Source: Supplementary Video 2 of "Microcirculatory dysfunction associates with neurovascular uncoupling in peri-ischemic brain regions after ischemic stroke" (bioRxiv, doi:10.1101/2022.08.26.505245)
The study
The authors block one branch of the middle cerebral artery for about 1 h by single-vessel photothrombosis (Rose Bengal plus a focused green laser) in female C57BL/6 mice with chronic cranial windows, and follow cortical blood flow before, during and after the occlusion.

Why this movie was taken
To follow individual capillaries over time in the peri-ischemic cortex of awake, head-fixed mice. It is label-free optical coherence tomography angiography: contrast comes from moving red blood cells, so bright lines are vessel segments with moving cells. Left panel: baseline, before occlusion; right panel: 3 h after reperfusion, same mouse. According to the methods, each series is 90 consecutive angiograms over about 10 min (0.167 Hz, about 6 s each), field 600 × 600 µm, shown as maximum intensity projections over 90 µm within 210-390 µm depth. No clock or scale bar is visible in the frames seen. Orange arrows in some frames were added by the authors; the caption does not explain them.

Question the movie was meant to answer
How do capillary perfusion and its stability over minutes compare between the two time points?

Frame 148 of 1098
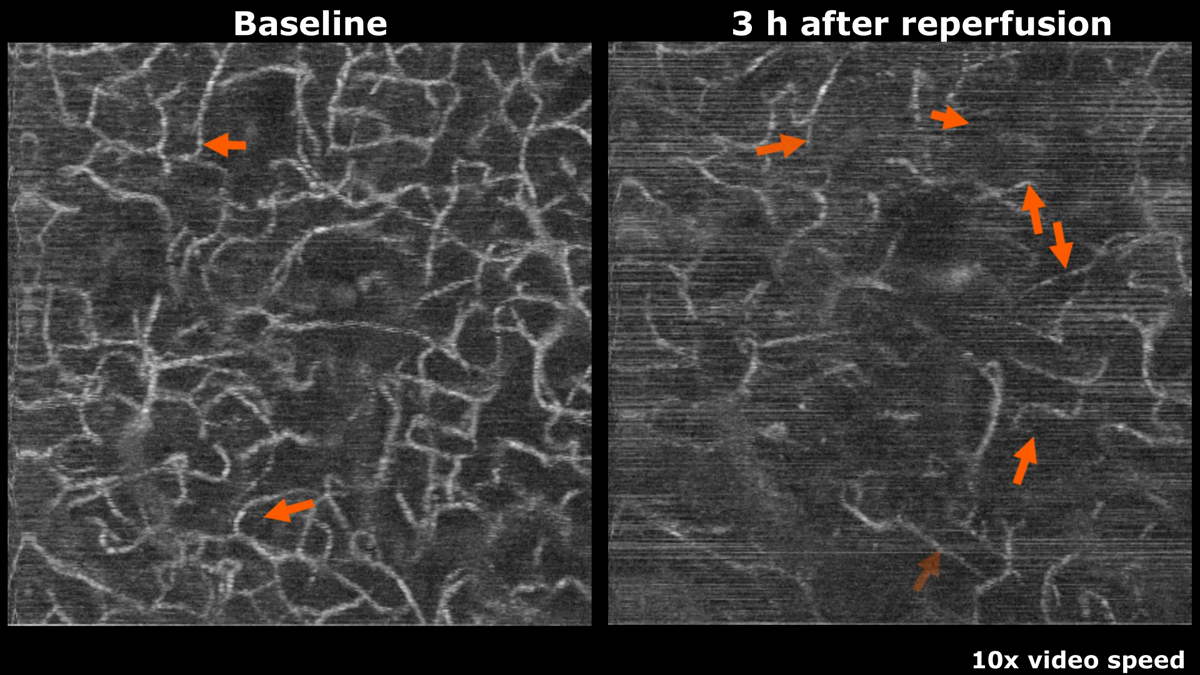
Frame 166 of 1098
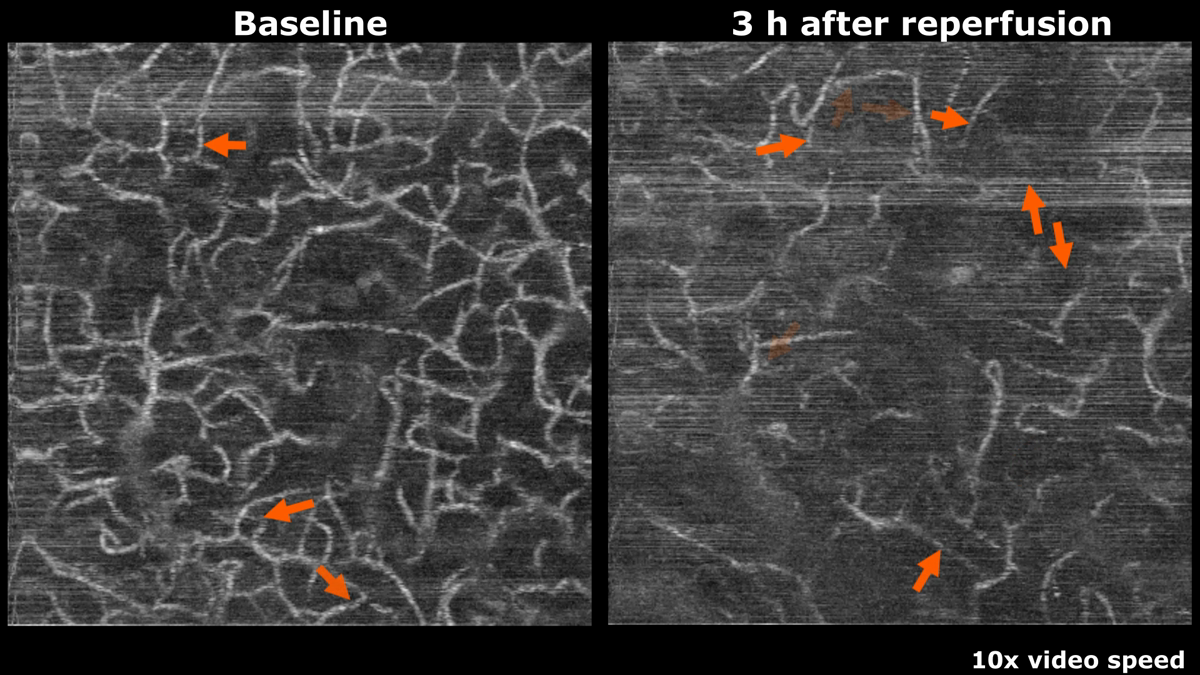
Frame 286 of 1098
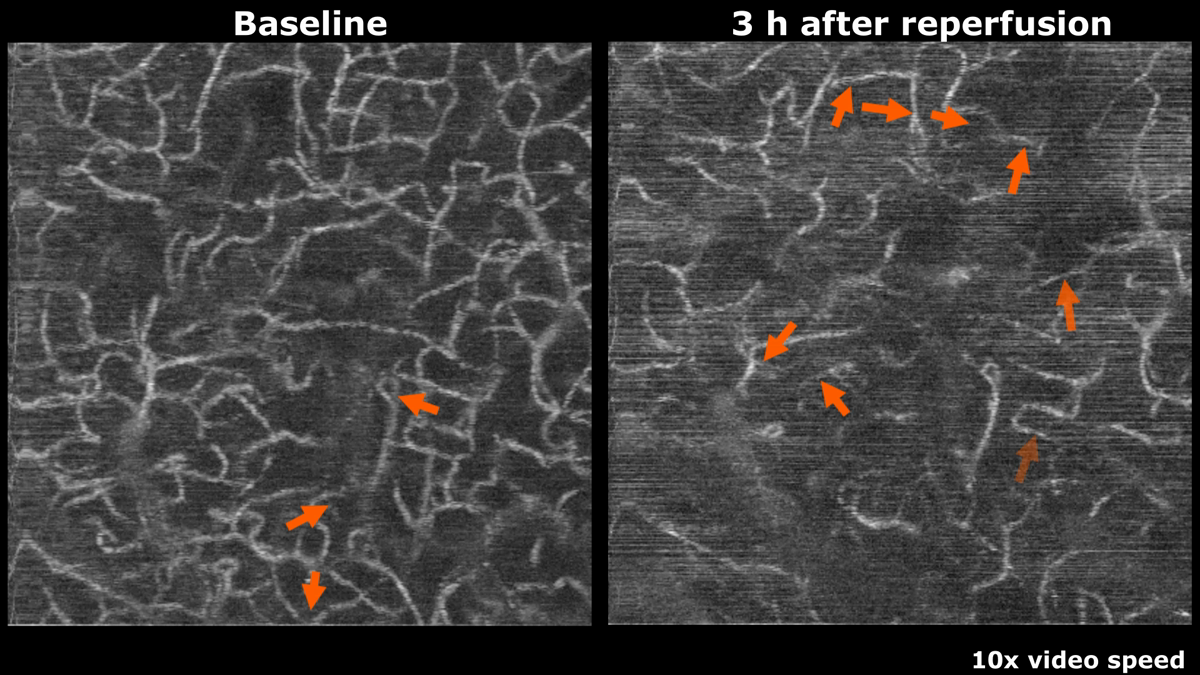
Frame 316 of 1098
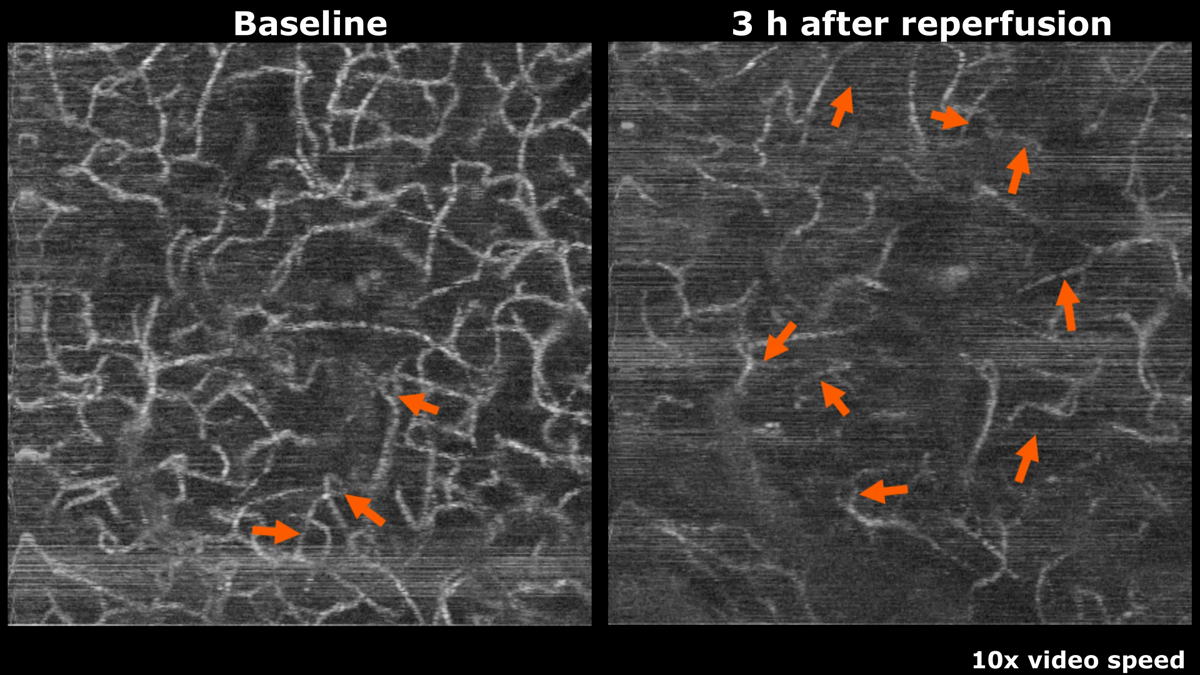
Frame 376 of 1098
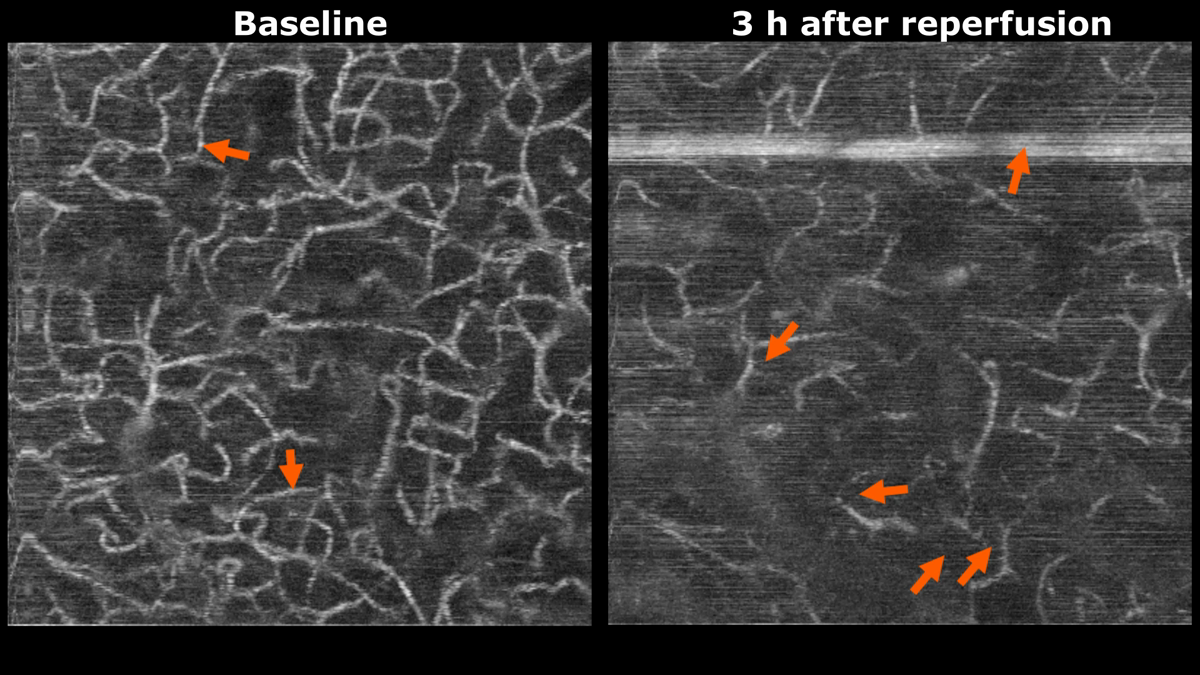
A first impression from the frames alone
A segment marked repeatedly at baseline coincides with one marked repeatedly after reperfusion. Baseline marks return to one capillary near the top left at about 125-187, 343-376, 436-467 and 716-781. In the reperfused panel, marks at about 148-187, 405-467 and 592-747 point to nearly the same tissue position, the slanted capillary's bend, where cells come and go. The large branching vessel aligns between panels, which supports the match. Stroke may therefore amplify stalling at a predisposed segment instead of picking segments at random. Lumen shape, branching angle, pericyte position or a low pressure drop could cause this. The meaning of the arrows is not stated, and this is one site in one mouse.

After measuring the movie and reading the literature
One capillary stalls before and after stroke
One brain capillary that briefly lost its blood-cell signal four times before a stroke lost it about as often three hours afterwards, but this single mouse does not settle whether capillaries that stall before a stroke are the ones that stall after it.

The question is whether a capillary that stalls in healthy cortex is the one that stalls after stroke. The decisive tests, other mice and depth-resolved volumes, are not available, and the simplest test in this field is negative: 10 of 12 baseline stallers stalled at 3 h, but so did 72 of 114 other perfused segments (p 0.21).

What is seen is narrower. Near the top left a slanted capillary reaches a V-shaped fork, from which a short stub runs down and a second limb turns up into a U-loop. The pattern is plain in the median images of both panels, and registration places the baseline stub on the 3 h stub. At baseline the stub vanished in 4 of 73 angiograms while its neighbours stayed bright; each disappearance lies inside one of the four arrow episodes, so the arrows mark stalls. At 3 h it vanished in 5 of 73: together with its parent at 6-7, alone at 11, and without a mark at 35-36. The segment therefore recurs, but it is not clearly amplified.

Of three reperfusion episodes cited by the first reader, only one marks this stub. The other two mark the sister limb, barely visible at baseline.

One recurrence does not show predisposition. Among 22 baseline and 36 three-hour marked sites, two coincide within 8 pixels where 0.8 are expected (p 0.19). I measured 209 segments. Early-baseline stalling predicted late-baseline stalling (odds ratio 10-16). Among perfused segments, baseline stallers stalled more often at 3 h after adjustment for brightness, length and position (partial r 0.19-0.28, p 0.005-0.039) and more than brightness-matched neighbours. Yet a simpler adjustment gave p 0.056-0.17, removing a cluster of five stallers gave p 0.16, and dropping any one of three segments gave p just above 0.05. The detector also flags far more segments at 3 h than the incidence plotted in Fig. 5H, so it over-calls. I read this as a suggestive trend in one animal.

The paper shows that stalling rises and plots stallograms for both time points, but numbers their segments separately. Persistent stalling of the same vessels is known: a review reports that OCT-stalled vessels stalled again a month later, and a Bessel-beam study finds that a subset stalls repeatedly. What remains new is carry-over across a stroke, seen here for one segment.

The cause is untested. The next test is to match segments across baseline, 3 h and 24 h in the authors' six mice, controlling for depth and signal.

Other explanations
(1) Chance coincidence in a field where many segments stall, about 30%. For: at least one 8-px coincidence of author marks is expected with probability 0.56; 72 of 114 non-stallers also stall by the detector. Against: adjusted and neighbour-matched trend.
(2) Shared low signal, depth or detection bias behind the field-wide trend, about 25%. For: stallers are dimmer at 3 h (33.5 versus 38 contrast), and the detector over-calls. Against: contrast adjustment keeps a trend; the stub drops to background while neighbours stay bright.
(3) Different capillaries or depths overlaid: unlikely for the stub, where fork, parent and U-loop match; true of the other two cited episodes, which mark the sister limb.
(4) Motion bands or arrow overlay: excluded for the 4 baseline stalls (neighbours unaffected); likely for 3 h angiogram 62.
(5) Upstream flow loss rather than a property of the segment: fits 3 h angiograms 6-7, not 11 (parent at 36-38) or 35-36. It is a mechanism, not exclusive of (1) or (2).

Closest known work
Nearest opened: PMC13334891 (review). It states that previously stalled capillaries are more prone to stall again in later weeks and that in Erdener 2019 (OCT) stalled vessels stalled again a month later. Same: persistent stalling segments, same method. Differs: no stroke between the two looks in that statement.
PMC10495839 (opened): a subset of capillaries stalls repeatedly; the same regions before and 1 week after photothrombosis are compared as group statistics. Differs: no segment-by-segment carry-over in the passages read.
PMC7152803 (opened): repeated stalls of the same segment within a session are commoner 28 days after stroke than at baseline. Differs: not baseline-to-stroke identity.
PMC8754422 (opened): review, nothing on recurrence in the passage returned.
Not readable: Erdener 2019 (PMC6501506) and Cruz Hernandez 2019 (PMC6508667). Erdener 2021 was not found.
Left as new: only the link of one segment's stalls before and after a stroke, plus an unproven trend.

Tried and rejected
The first arrow-tip match used an area cap that dropped most arrows and was redone. Author marks gave no significant enrichment at any radius from 8 to 25 px (p 0.19-0.55). A second marked pair, baseline (257,474) and 3 h (252,451), lies 7 px apart after mapping but was not checked as the same segment. Matching the video to the stallogram rows was not done, because the video shows 74 of 90 angiograms. Lumen, branching angle, pericytes and cell type cannot be measured here.

